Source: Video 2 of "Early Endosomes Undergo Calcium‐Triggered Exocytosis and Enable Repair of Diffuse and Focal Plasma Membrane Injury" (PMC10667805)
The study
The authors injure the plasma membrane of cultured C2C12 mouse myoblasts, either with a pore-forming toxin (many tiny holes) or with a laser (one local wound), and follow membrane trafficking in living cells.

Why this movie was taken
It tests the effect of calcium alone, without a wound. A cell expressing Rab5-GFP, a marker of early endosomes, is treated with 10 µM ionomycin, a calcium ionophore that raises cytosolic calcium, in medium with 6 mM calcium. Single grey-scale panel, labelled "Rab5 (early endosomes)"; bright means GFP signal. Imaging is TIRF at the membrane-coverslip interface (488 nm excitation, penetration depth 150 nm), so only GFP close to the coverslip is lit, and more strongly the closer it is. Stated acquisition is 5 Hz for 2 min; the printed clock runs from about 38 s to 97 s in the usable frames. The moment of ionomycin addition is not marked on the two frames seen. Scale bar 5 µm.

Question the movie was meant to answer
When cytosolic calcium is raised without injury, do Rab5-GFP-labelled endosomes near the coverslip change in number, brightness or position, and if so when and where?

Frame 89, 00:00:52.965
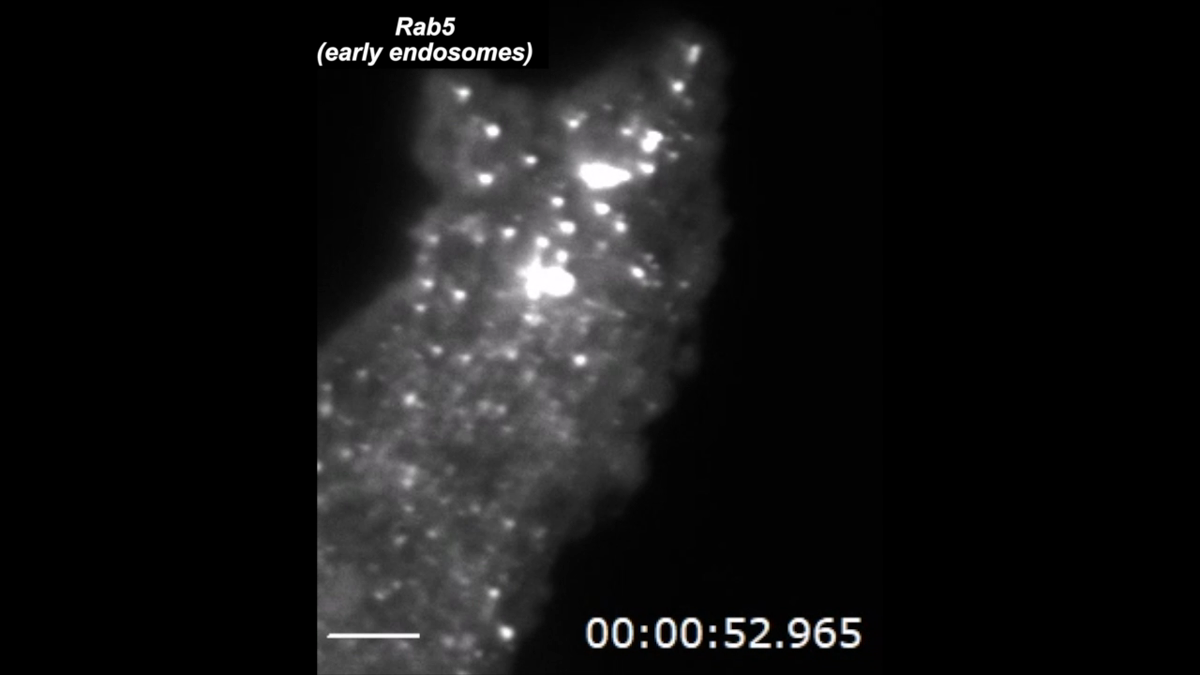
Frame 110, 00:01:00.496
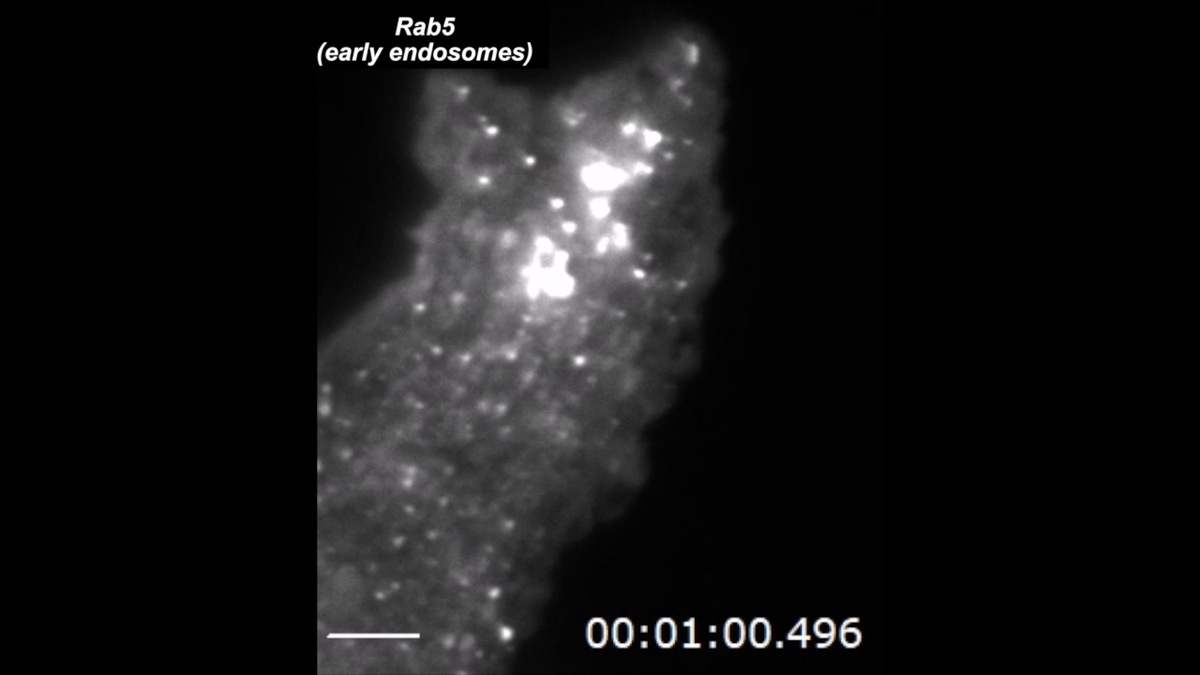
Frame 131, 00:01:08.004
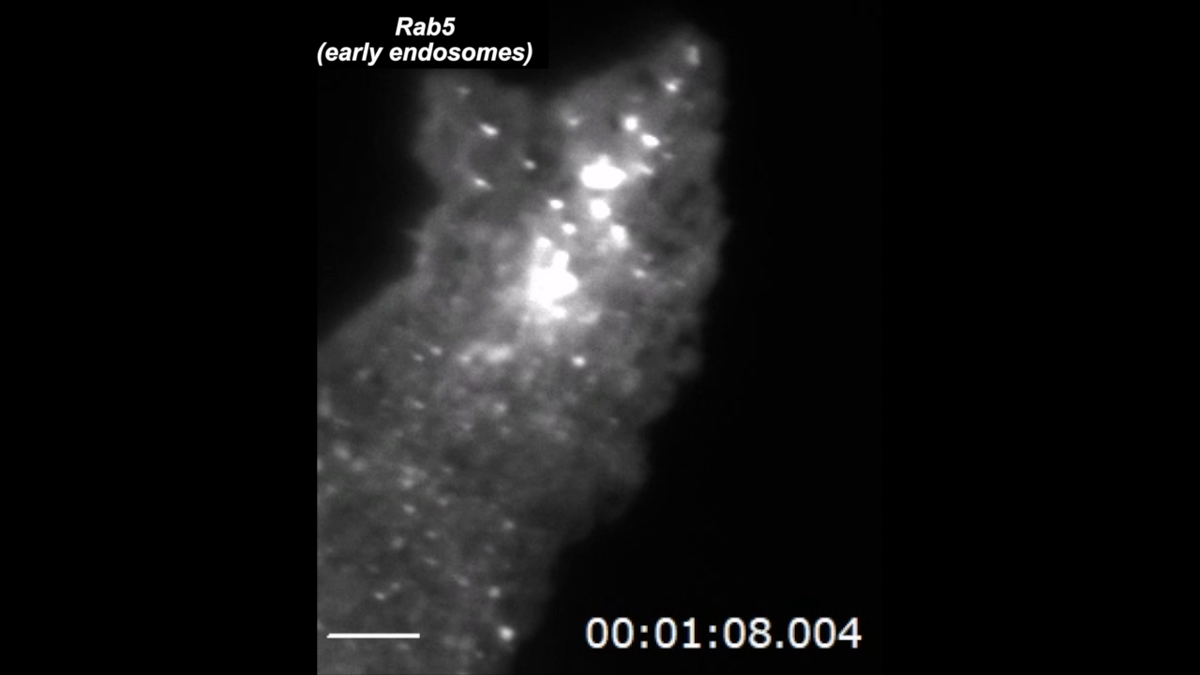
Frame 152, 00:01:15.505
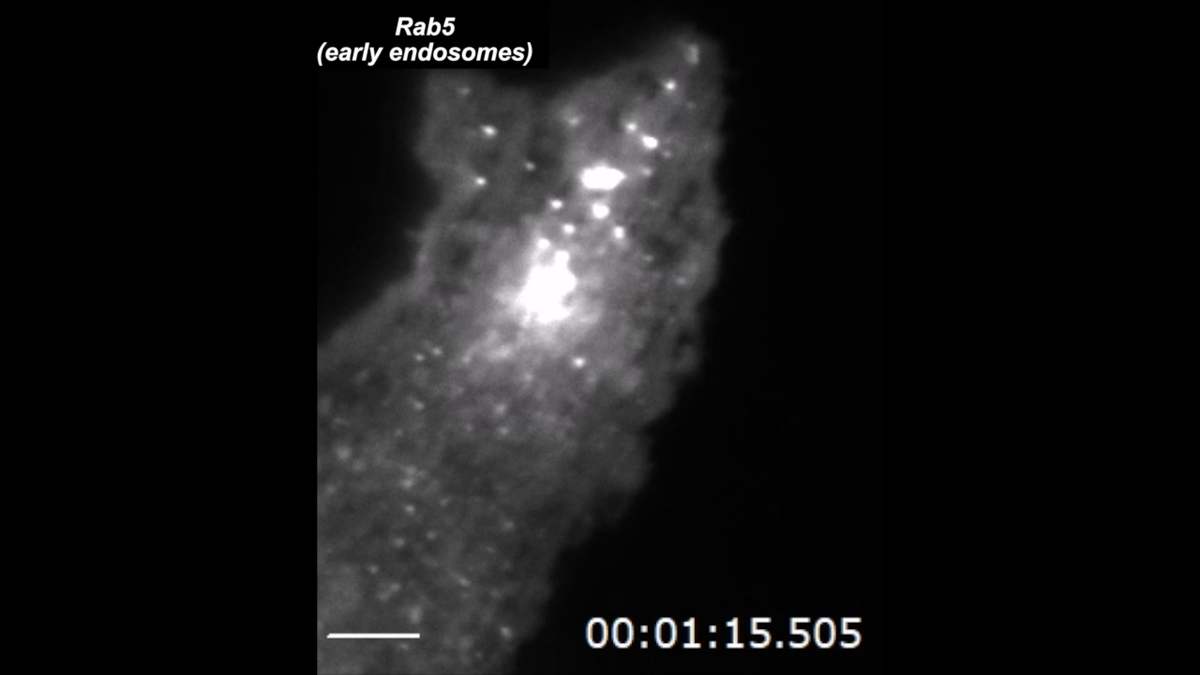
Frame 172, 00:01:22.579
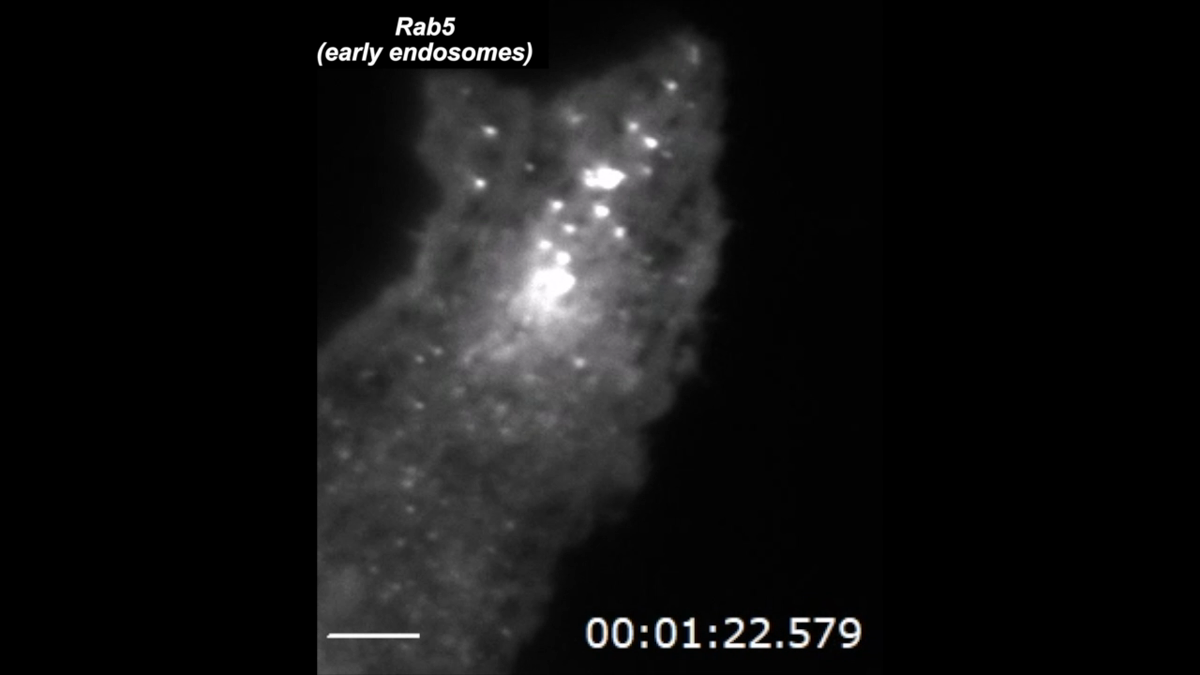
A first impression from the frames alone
The Rab5 build-up passes in sequence from the upper body to the central body and then clears. Seen: the upper body and its neighbours brighten and swell from about 56 s. Glow at the central body starts at about 63 s and peaks near 75 s, by which time the upper body's haze has already faded. The central gain then clears after about 78 s. No bright endosomes travel between the two sites. A uniform ionophore rise in calcium would not by itself predict an ordered, reversible pulse several micrometres apart. Inference: a slow local signal or cortical change may pass through the cell, such as contraction, ventral membrane settling or a regenerative calcium or lipid signal, bringing deeper endosomes briefly into the evanescent field. Two independent local events with different delays remain possible, because only two main sites are compared.

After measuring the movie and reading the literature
Two Rab5 clusters glow in turn after ionomycin
In one ionomycin-treated myoblast, Rab5-GFP haze rises around an upper endosome cluster about 8 s before it rises below a second cluster about 6 µm away; the order is real, but this single movie cannot tell two local releases with different delays from a slow signal spreading through the cell.

Two limits come first. This is one ionomycin-treated cell with no calcium, membrane or vehicle control, and my last test went against the explanation I first preferred.

The observation holds. Two large Rab5-GFP bodies lie about 6 µm apart. Haze around the upper one is half-risen at 56.6 s and peaks at 63.4 s; haze below the central one is half-risen at 64.8 s and peaks at 75.1 s. Annuli and patches without saturated pixels keep that order. Drift is at most 0.3 px and a lower zone only declines, so stage, splice and lamp do not explain it. 'Clears' is only partly right: relative to a nearby lobe the upper haze returns to its start, but the central haze is still 1.3 times baseline at the end.

Does a signal travel? Smoothed data suggested two local events: onset later on both sides of the upper body, then a flat central plateau, with a separate central maximum and a profile that broadens. Endosomes between the sites swell where they sit. But smoothing can make plateaus. In 277 unsmoothed, unsaturated patches, a plane front predicted held-out onset times better than a two-site step (R2 0.43 versus 0.18), and onset did not grow later away from the central site. Against a plane front, the upper half has no gradient along the axis (rho 0.09): there, onset grows with distance from the upper body (rho 0.52), as outward spread would give. Abrupt losses of small endosomes (29 of 131) show no significant order, with low power, while a looser threshold does suggest one. Few of those losses show the total-intensity rise expected of fusion, so fusion is inferred from the paper and not shown by my tracks.

I still lean, weakly, to calcium-triggered release at Rab5-rich clusters with different delays plus spread of label. A slow spreading signal is a serious rival, and settling of the cell is not excluded. The proper verdict on the first reader's cause is 'cannot tell'.

Video S1, a laser-wounded cell, shows haze mid-cell about 2 s before the far Rab5-rich end. That is a different stimulus, so it is not a repeat.

The paper reports ionomycin-triggered endosome exocytosis and dispersal, and Figure 3J shows one endosome doing so; no regional order is plotted. Early-endosome loss that follows a calcium wave is published for wounded endothelium. What is left is an unplotted spatial order, without a wound, in one cell. Calcium and membrane imaging without saturation, in many cells, would decide it.

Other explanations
(1) Slow travelling or outward-spreading signal (calcium, lipid, cortex), about 30%. FOR: plane front is the best patch model (CV R2 0.43; distance-from-upper 0.33 overall and 0.39 near the axis, equal to the plane there) and onset is graded in the central half (0.60 s/µm, rho 0.50); smoothed plane fit R2 0.66, about 1.4 µm/s. AGAINST: no axial gradient in the upper half (rho 0.09); more than half the held-out variance is unexplained; 29 of 131 puncta had abrupt losses and these show no significant order (rho 0.28, p 0.14, low power). A looser loss threshold did give later medians down the cell (55.1, 61.9, 62.3, 62.6, 68.7, 72.3 s) but dimming biases it and zone counts do not follow it. (2) Contraction or membrane settling, about 12%. FOR: right rim also rises about 1.37x, peak 77 s. AGAINST: outline drift at most 0.3 px; some bright puncta steady. (3) Diffusion of Rab5-GFP from upper to central site alone, about 8%. FOR: onset grows with distance from the upper body. AGAINST: separate central maximum. (4) Artefact (local focus/angle, bleaching, clipping), about 5%: accounts for late dimming, not easily for two local rises at different times.

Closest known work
Nearest: PMC10161044 (opened): in laser-wounded HUVEC, early-endosome disappearance follows the injury calcium wave seen with R-GECO, ring by ring. Same: early-endosome loss timed by place. Differs: wound, endothelium, calcium measured; its ionomycin assay concerns lysosomes. PMC10667805 (source, opened): same movie and cargo dispersal; no spatial order. PMC439782 (opened): ionophore-triggered lysosome fusion in fibroblast TIRF, with brightening on approach; no regional order in passages read. Left as new: an ordered haze rise at two Rab5 clusters without a wound, in 1 cell.

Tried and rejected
Two-site step as a sufficient account of onset: lost to a plane front in blocked cross-validation (0.18 versus 0.43). Plane front as proof of a wave: upper half has no axial gradient, so not accepted either. Smoothed plane fit and SVD (98.7% in two components): neither separates the models. Puncta-loss order: depends on threshold. S1 puncta-loss order: weak (rho 0.17). Seven literature searches found no closer report; only openly licensed titles/abstracts were searched.

